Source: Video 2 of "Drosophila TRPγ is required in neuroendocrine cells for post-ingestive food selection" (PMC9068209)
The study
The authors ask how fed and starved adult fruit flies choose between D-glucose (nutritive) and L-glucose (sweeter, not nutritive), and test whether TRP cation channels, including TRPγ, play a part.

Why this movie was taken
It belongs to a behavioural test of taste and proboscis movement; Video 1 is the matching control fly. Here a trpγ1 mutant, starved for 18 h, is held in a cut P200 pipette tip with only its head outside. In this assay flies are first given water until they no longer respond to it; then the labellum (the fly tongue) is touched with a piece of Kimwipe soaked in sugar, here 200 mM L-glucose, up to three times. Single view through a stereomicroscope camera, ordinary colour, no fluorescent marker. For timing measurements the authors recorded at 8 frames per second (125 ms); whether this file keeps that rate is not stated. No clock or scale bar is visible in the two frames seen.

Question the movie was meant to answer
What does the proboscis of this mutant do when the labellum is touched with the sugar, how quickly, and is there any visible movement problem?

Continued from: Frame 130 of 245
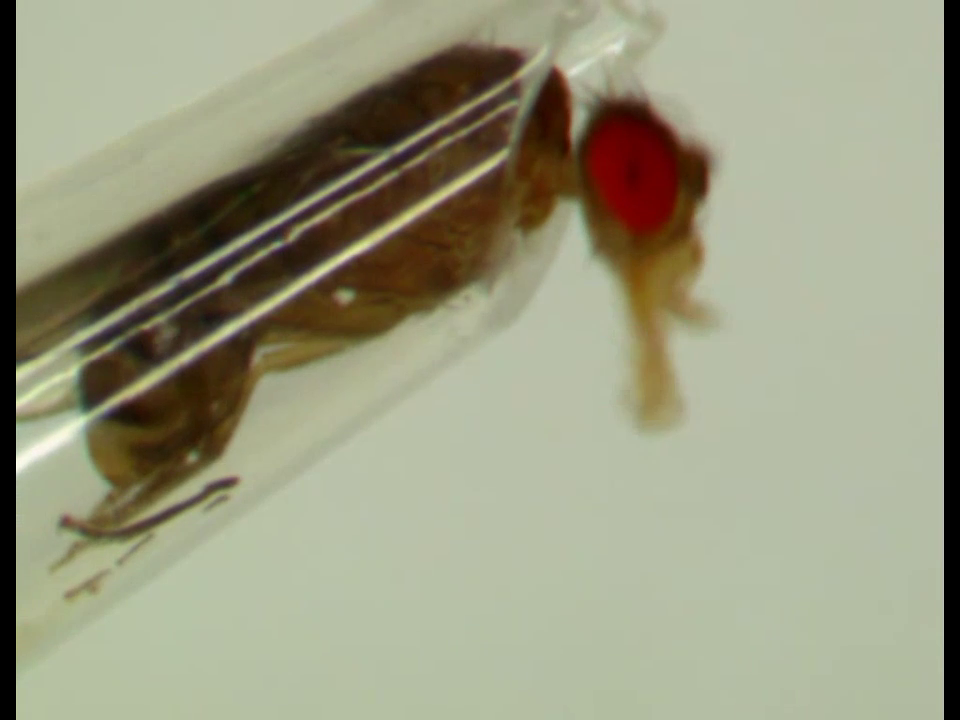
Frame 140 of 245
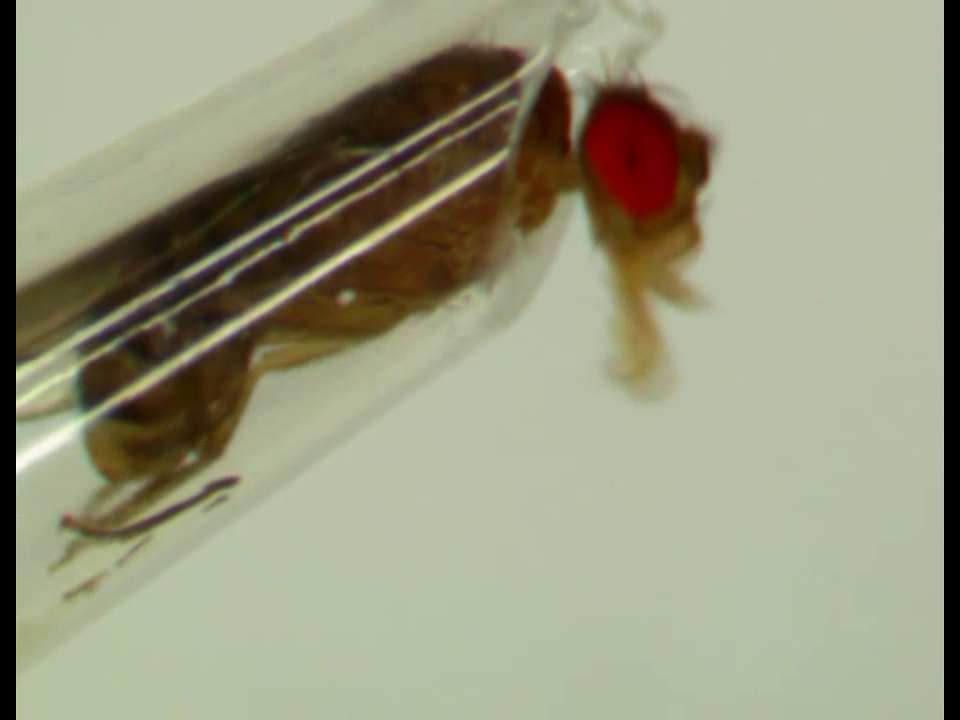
The mutant is lifting its head and drawing the proboscis up and slightly back, the first clear loss of downward reach since full extension. By frame 133 the labellum has risen by more than the eye, so head lifting alone does not account for it. The haustellum now angles back, with a wider gap between it and the maxillary palp, probably through flexion at the rostrum-haustellum joint, although a sideways swing could also foreshorten it.

Extensor drive may therefore be starting to wane as the taste signal from residual L-glucose fades, or this may be the upstroke of another search movement. The proboscis is still well out and no food touches it, so retraction is not established. The smeared labellum with a second trace fits rapid motion, but does not show whether its lobes are opening.

The curled abdominal tip lifts slightly off the hind legs in the same step, opening a gap, while the thorax and visible legs stay still. Abdominal, neck and proboscis muscles are thus changing together, perhaps through a shared change in arousal or posture rather than a leg-driven struggle. The posture then stays unchanged to frame 140, again leaving a single step with no measurable speed.

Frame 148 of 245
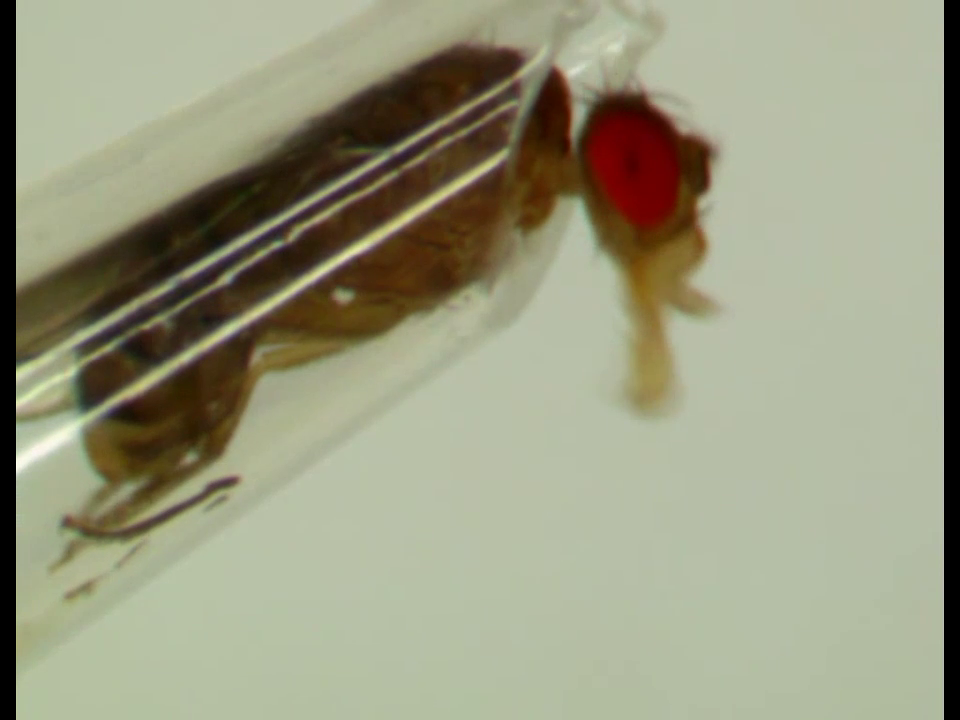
The mutant is still actively driving its extended proboscis: it has lowered its head again and swung the labellum down and slightly forward, partly undoing the last lift. The eye and maxillary palp drop along with the labellum, so neck muscles probably account for much of the regained reach. The haustellum also looks straighter, with the labellum a little further forward relative to the eye, which suggests some re-extension at the rostrum-haustellum joint.

This weakens my suggestion that extensor drive was waning; the lift now looks more like the upstroke of a search movement, with residual L-glucose or lingering central taste activity still the likely drive. The abdomen and visible legs stay still, again arguing against general struggling. The labellum remains blurred at its edges, so spreading of its lobes cannot be judged.

The whole change is one step between frames 141 and 143, followed by an unchanged picture. It shows coordinated head and proboscis movement, but not its true speed or any subtle motor defect.

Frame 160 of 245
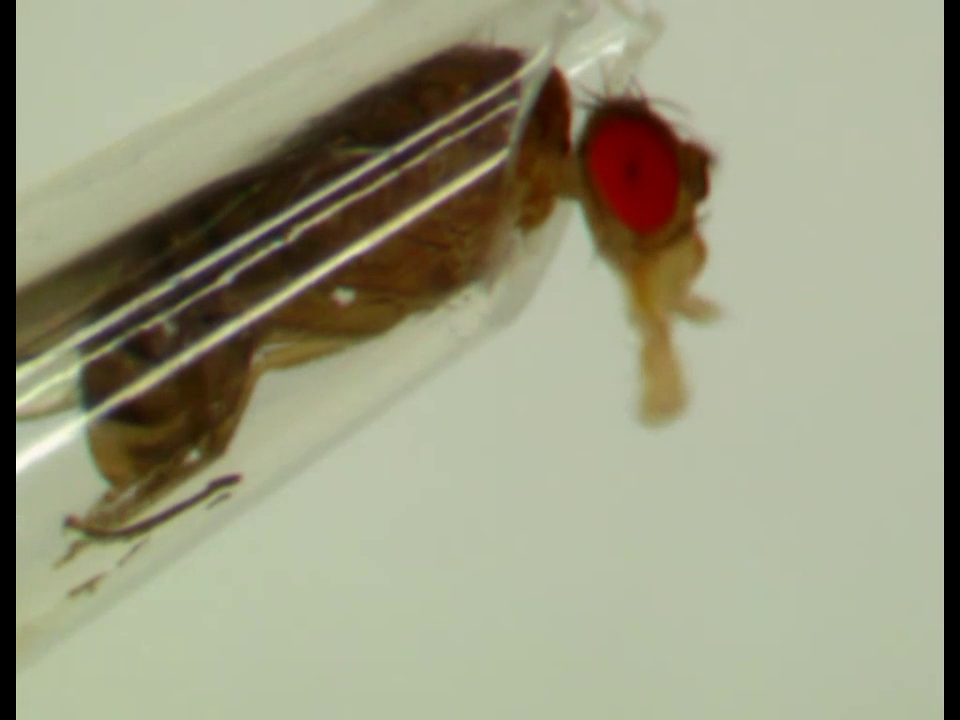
The mutant is still driving its proboscis outward without food and has now extended it a little further down and forward. By frame 154 the labellum has dropped by more than the eye, so the small head dip explains only part of the gain. The haustellum now slants slightly forward, probably through further extension at the rostrum-haustellum joint. This continues the recovery from the earlier lift, and it further weakens the idea that extensor drive was fading. Residual L-glucose or lingering central taste activity remains the likely drive.

The labellum is now sharp enough to show a compact, blunt end without obvious flaring. The broader outline at frame 100 was therefore probably smear, although lobes opening toward or away from the camera would be hard to see from the side.

The abdominal tip curls back down toward the hind legs, partly closing the gap that opened at frame 133, and the legs shift slightly. The abdomen has thus lowered and lifted along with the head and proboscis, which hints at a shared change in posture. The posture then stays unchanged to frame 160, probably a repeated picture, so it does not demonstrate steady holding.

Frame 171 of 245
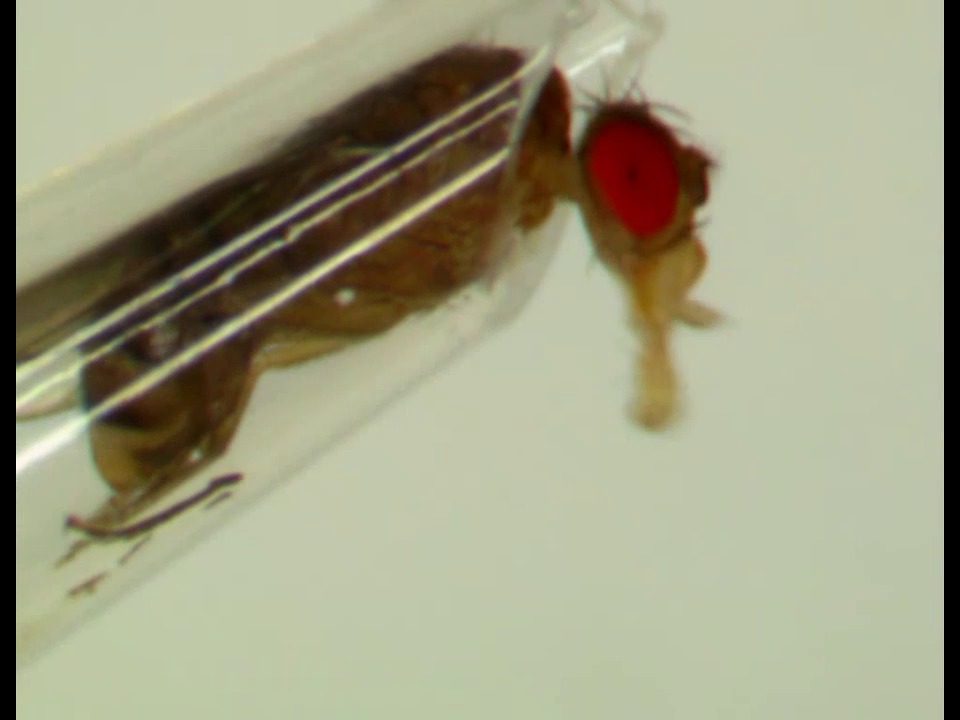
The mutant is still holding its proboscis out without food, and it has made a small backward adjustment at the tip without shortening it. By frame 167 the labellum has moved slightly back while staying at least as low. The haustellum, which slanted a little forward at frame 160, now hangs nearly straight down. The eye and maxillary palp shift only slightly, so most of this movement probably comes from the rostrum-haustellum joint on a protracted rostrum.

Keeping its reach while changing direction suggests that extensor drive persists, perhaps sustained by residual L-glucose or lingering central taste activity. The reversal fits small search swings, but it is slight enough to be settling of the posture. The labellum looks narrower with soft edges, so a turn or motion blur is as likely as any change in its lobes.

The abdominal tip presses a little further down onto the hind legs, continuing its return, while the legs themselves barely move, giving no sign of struggling. The posture is then unchanged to frame 171, again a single step that gives no speed.

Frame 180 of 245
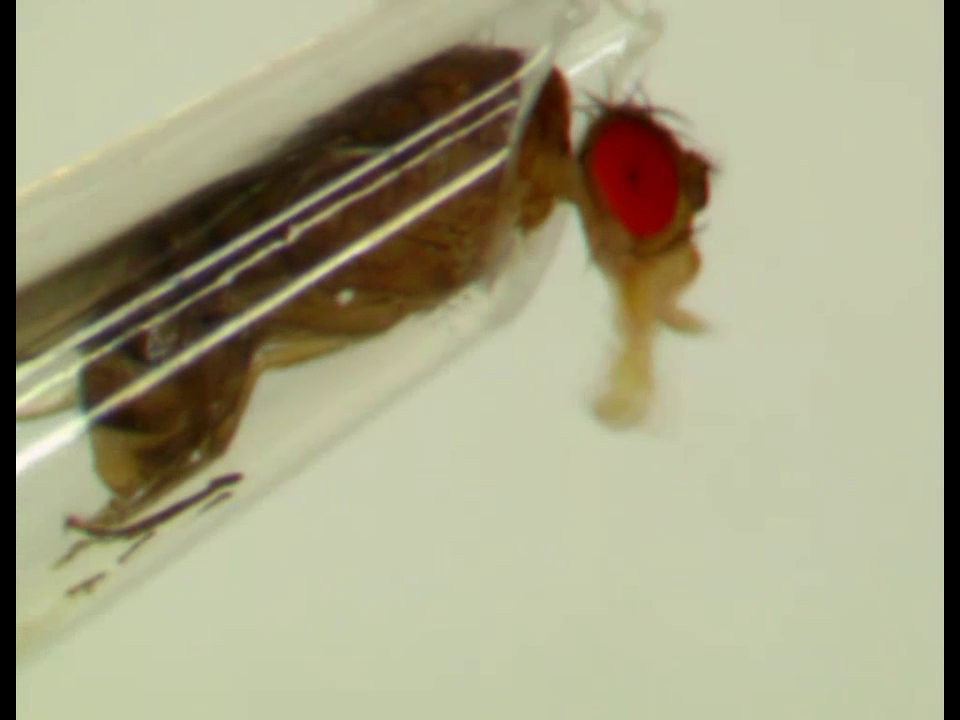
The mutant has launched another backward sweep of its extended proboscis, still with no food in contact. By frame 177 the labellum has swung clearly back toward the body with almost no loss of reach, so the fly is redirecting the proboscis rather than folding it. The maxillary palp tips down and back in the same step while the eye hardly moves, as it did in the sweep at frame 112. That recurrence supports the rostrum turning along with the haustellum, with little help from the neck.

This larger swing makes the slight backward shift at frame 167 look more like the start of a sweep than settling. Coming after the forward recovery of frames 143–154, it strengthens the case for repeated search swings, probably sustained by residual L-glucose or lingering central taste activity.

The faint smear ahead of the labellum fits rapid motion and prevents judging lobe opening. The abdomen and visible legs stay still, and the unchanged posture to frame 180 is probably a repeated picture, so the true speed remains unknown.

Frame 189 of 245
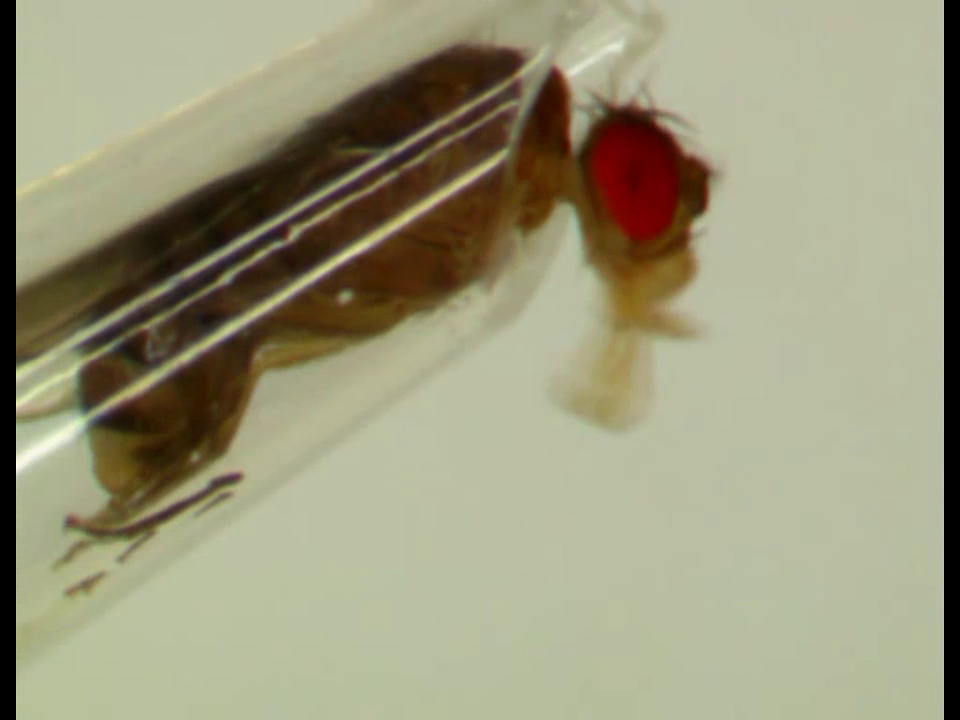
The mutant is now sweeping its haustellum rapidly at the rostrum-haustellum joint, still extended and with no food in contact. By frame 186 the haustellum and labellum have blurred into a fan that is narrow at that joint and widens toward the tip, reaching from nearly straight down to well back under the head. The eye is still clear and dips only slightly, and the palp shifts a little, so most of the motion is at this one joint, with at most a small contribution from the neck and from turning of the rostrum. In other work, separate muscles housed in the rostrum extend and flex the haustellum, which can move independently of the rostrum (PMC7316511); those muscles are the likely movers here.

The smear is fairly continuous, unlike the two separate traces at frame 112, so real motion during one exposure is more likely than blended pictures. Its direction is hidden, but a swing this wide argues further against gross weakness. It fits continued search, probably driven by residual L-glucose or lingering central taste activity. The still abdomen and legs again give no sign of struggling.

The posture repeats to frame 189, so no frequency can be measured, and lobe opening cannot be told from smear.

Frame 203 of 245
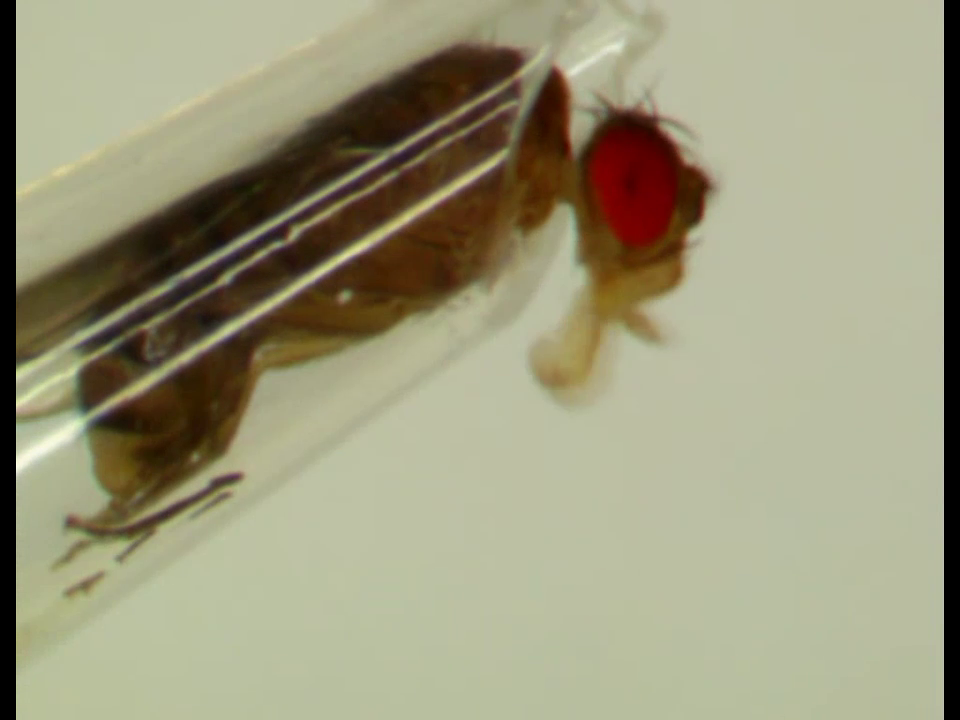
The mutant has carried its haustellum to the rear of the sweep and flexed it upward, the second clear loss of reach since full extension. By frame 196 the labellum sits higher and further back under the head even though the eye has dipped slightly, so the rise must come from the proboscis, not the neck. The maxillary palp points further down and the front of the rostrum has moved back a little. The proboscis base is therefore probably turning too, while the rostrum-haustellum joint flexes.

The labellum is fairly distinct, with a faint trace ahead of and below it. It probably arrived from the front and slowed here, as expected near a turning point. The similar shortening at frame 133 reversed, so this could be another search upstroke. Early retraction, as residual L-glucose or lingering central taste activity fades, is equally possible.

The blunt labellar tip shows no clear lobe spreading, and the abdomen and legs stay still. The posture then repeats to frame 203, leaving speed unmeasurable.

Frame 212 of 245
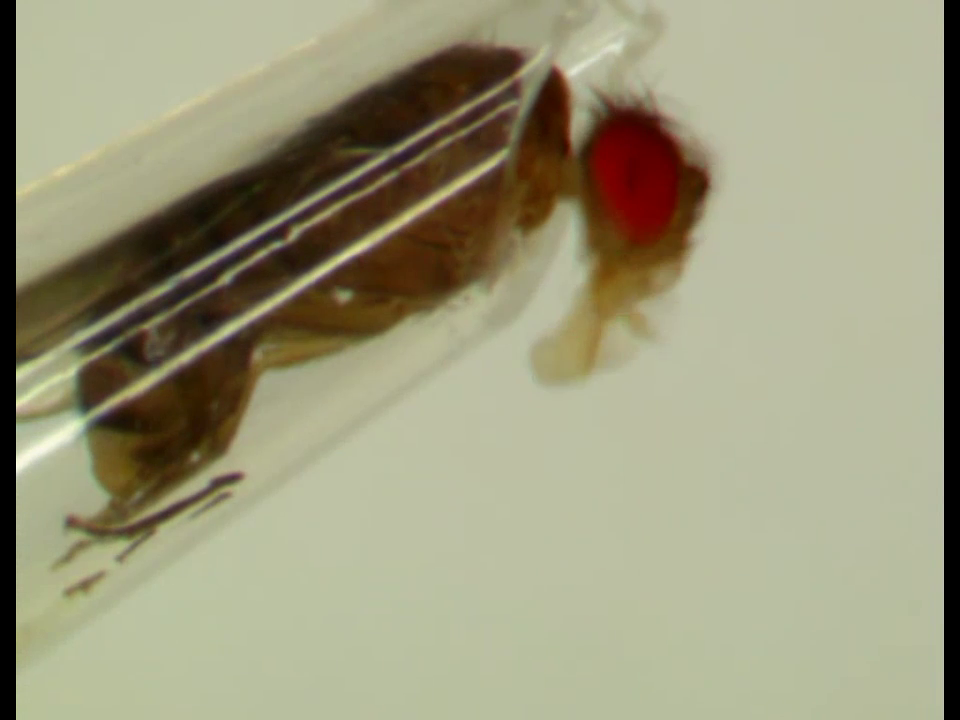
The mutant is drawing its proboscis in further while moving its head, so retraction now looks somewhat more likely than another search upstroke. By frame 205 the labellum has risen more than the lower edge of the eye, so the head movement does not explain all of the lost reach. The front of the rostrum has faded into a smear and the maxillary palp lies further back and is less distinct, which suggests that the rostrum is moving too, probably beginning to fold toward the head capsule.

The main labellar outline remains at the rear, but a faint trace extends forward of it. The haustellum may be swinging forward as it folds, or making another search stroke; the smear hides its direction. Fading residual L-glucose or central taste activity could release retractor muscles, but the proboscis is still partly out.

Blurred head bristles point to active neck muscles, while the abdomen and legs stay still. The posture then repeats to frame 212, giving no retraction speed.

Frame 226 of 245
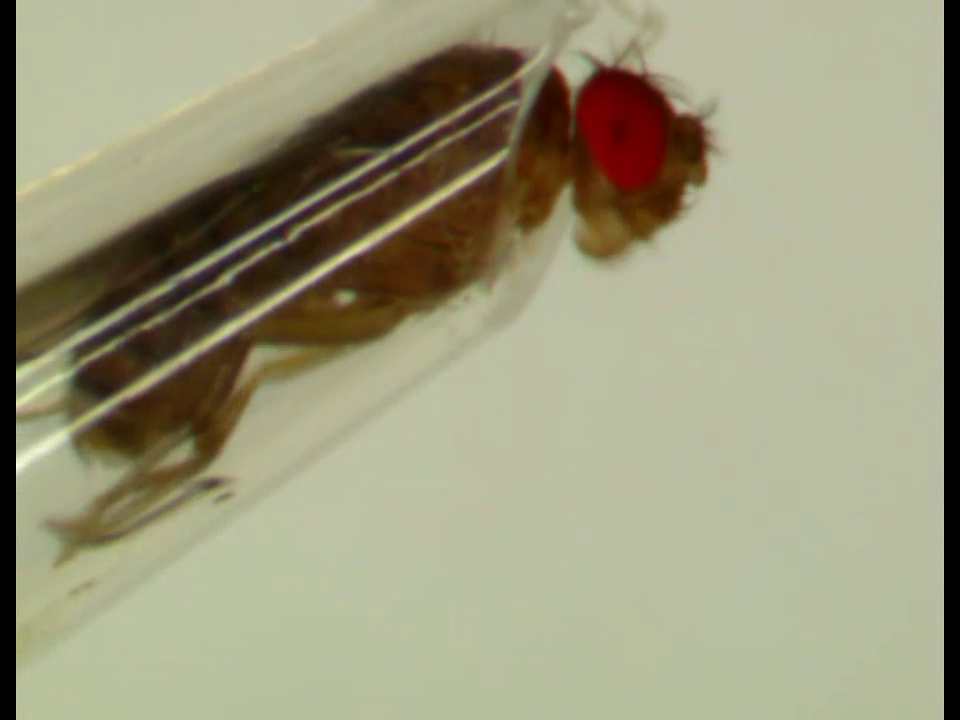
The mutant has now retracted its proboscis, ending the extension bout and confirming that the shortening at frame 205 was leading into folding. By frame 219 the head has lifted, the maxillary palp no longer stands out below it, and the haustellum has swung forward to hang nearly straight down, shorter and smeared. By frame 226 the rostrum and haustellum are folded under the head, leaving only the pale labellar tip showing, much as at rest before contact. Retractor muscles have probably taken over as the drive from residual L-glucose or lingering central taste activity faded.

Over the same steps, neck muscles raise the head and bring it closer to the thorax, the curled abdomen lifts and straightens, and the hind legs shift. The whole body may be leaving an aroused, searching state, though struggling could also contribute.

The mutant can therefore complete extension and return, with no gross movement failure. Retraction spans just two distinct steps, so its speed and any subtle defect remain unmeasured.

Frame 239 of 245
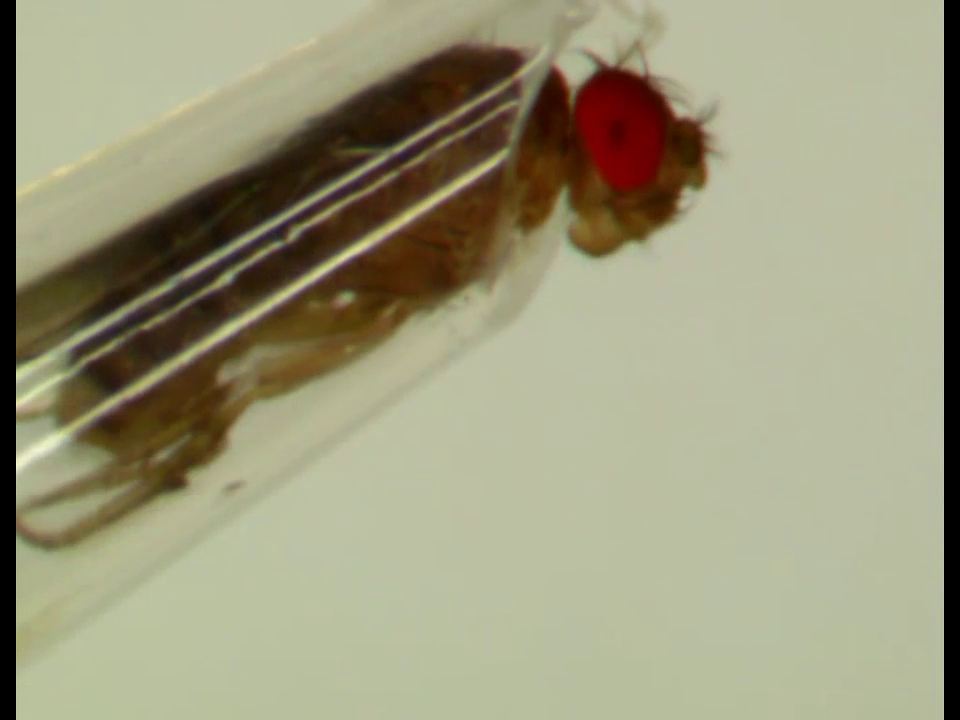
The mutant keeps its proboscis retracted while its hind legs and abdomen become active, so the leg and feeding motor systems are now behaving separately. By frame 237 the hind legs, whose ends had been bunched together behind the abdomen, have spread and reached further back, one curving along the pipette wall, while the abdominal tip lengthens backward and changes shape. The fly is probably pushing against its confinement, though a grooming stroke is possible. This weakens my frame 226 suggestion that the whole body was leaving an aroused state: the feeding bout has ended, but general activity has not.

The labellum is sharper and tucked slightly further back under the head, consistent with folding being completed. Without a new touch, its stillness does not show whether the fly would respond to L-glucose again.

The hind legs can still be repositioned, but one step inside a tube cannot test the fine leg control linked to TRPγ in other work.

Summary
In other work, sugar on labellar bristles excites sweet-sensing neurons, whose signals reach proboscis motor neurons through the subesophageal zone, and hunger amplifies this pathway (PMC9292995). This starved trpγ1 mutant kept its proboscis folded as the wick approached, with almost no gap left by frame 28. At frame 37 the mouthparts visibly met the wick, probably with partial extension while the head dipped toward it. Full extension appeared at frame 47, when the wick was gone and the head was lifted. The fly then kept its proboscis out without food while the head, rostrum and haustellum swung it back, forward and up (frames 57–195), including a wide, blurred haustellar sweep at frame 186. Residual L-glucose or lingering central activity probably sustained this. Retraction ran from about frames 195–205 to 226; the hind legs then moved while the proboscis stayed folded (frame 237). The file repeats pictures, changing every 8–14 frames, about 10 on average. If each picture is one 125 ms exposure, the extension bout (17 pictures) lasted about 2 s, but the true playback rate is unknown.

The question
The movie answers partly. After one visible touch with L-glucose, the mutant fully extends its proboscis, redirects it repeatedly and retracts it (frames 37–47, 57–195, 205–226). I saw no paralysis, collapse or gross movement failure. Visible contact and full extension are one picture apart, and near-contact (frame 28) and full extension two, perhaps 0.1–0.25 s at the recording rate. The control fly in Video 1, whose file repeats pictures in the same way, behaves much alike. Its labellum seems to touch the wick for two pictures before extension begins, it extends partly on the wick for two more, and full extension appears once the wick is gone. It then sweeps its proboscis without food and folds it after about 10 pictures, against the mutant's 17. The mutant is therefore not visibly slower to extend than this control, and sweeping after the touch is not peculiar to it; the longer bout could be chance. One fly of each kind, uncertain playback and coarse sampling prevent an exact delay. In another fly model, slowing took this response from 0.30 to 0.57 s (PMC5715132), a difference of about two pictures here, so mild slowing, tremor or imprecision could be missed. The movie cannot separate sugar from touch or show what TRPγ does.

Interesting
1. The proboscis keeps sweeping long after the wick leaves (frames 47–195), as the control's also does. This could be local food search driven by residual sugar or central persistence. I am confident of the sweeps, moderately of search. Blotting the labellum, or optogenetically silencing sweet neurons after contact, would separate the two sources; water and dry touches would test touch.

2. The abdomen's curl often follows the head and proboscis. It curls ventrally as the head dips at frame 71, lifts slightly as head and proboscis lift at frame 133, curls again over frames 153–176, and straightens with retraction (frames 218–226). Feeding drive may recruit body posture, or the fly may be shifting against its confinement. Confidence in a real link is low to moderate, from one bout, and the control's abdominal tip is out of view. Tracking abdomen, head and proboscis over many sugar and water trials would test it.

3. The haustellum sweeps widely while the rostrum stays fairly steady (frame 186), and it shortens before the rostrum folds (frames 195–226). This fits separate muscles for the two joints, already shown in other work (PMC7316511); a fixed retraction order is tentative. High-speed two-view tracking with silencing of the haustellum flexor or rostrum retractor motor neurons, in mutants and controls, could test the order.

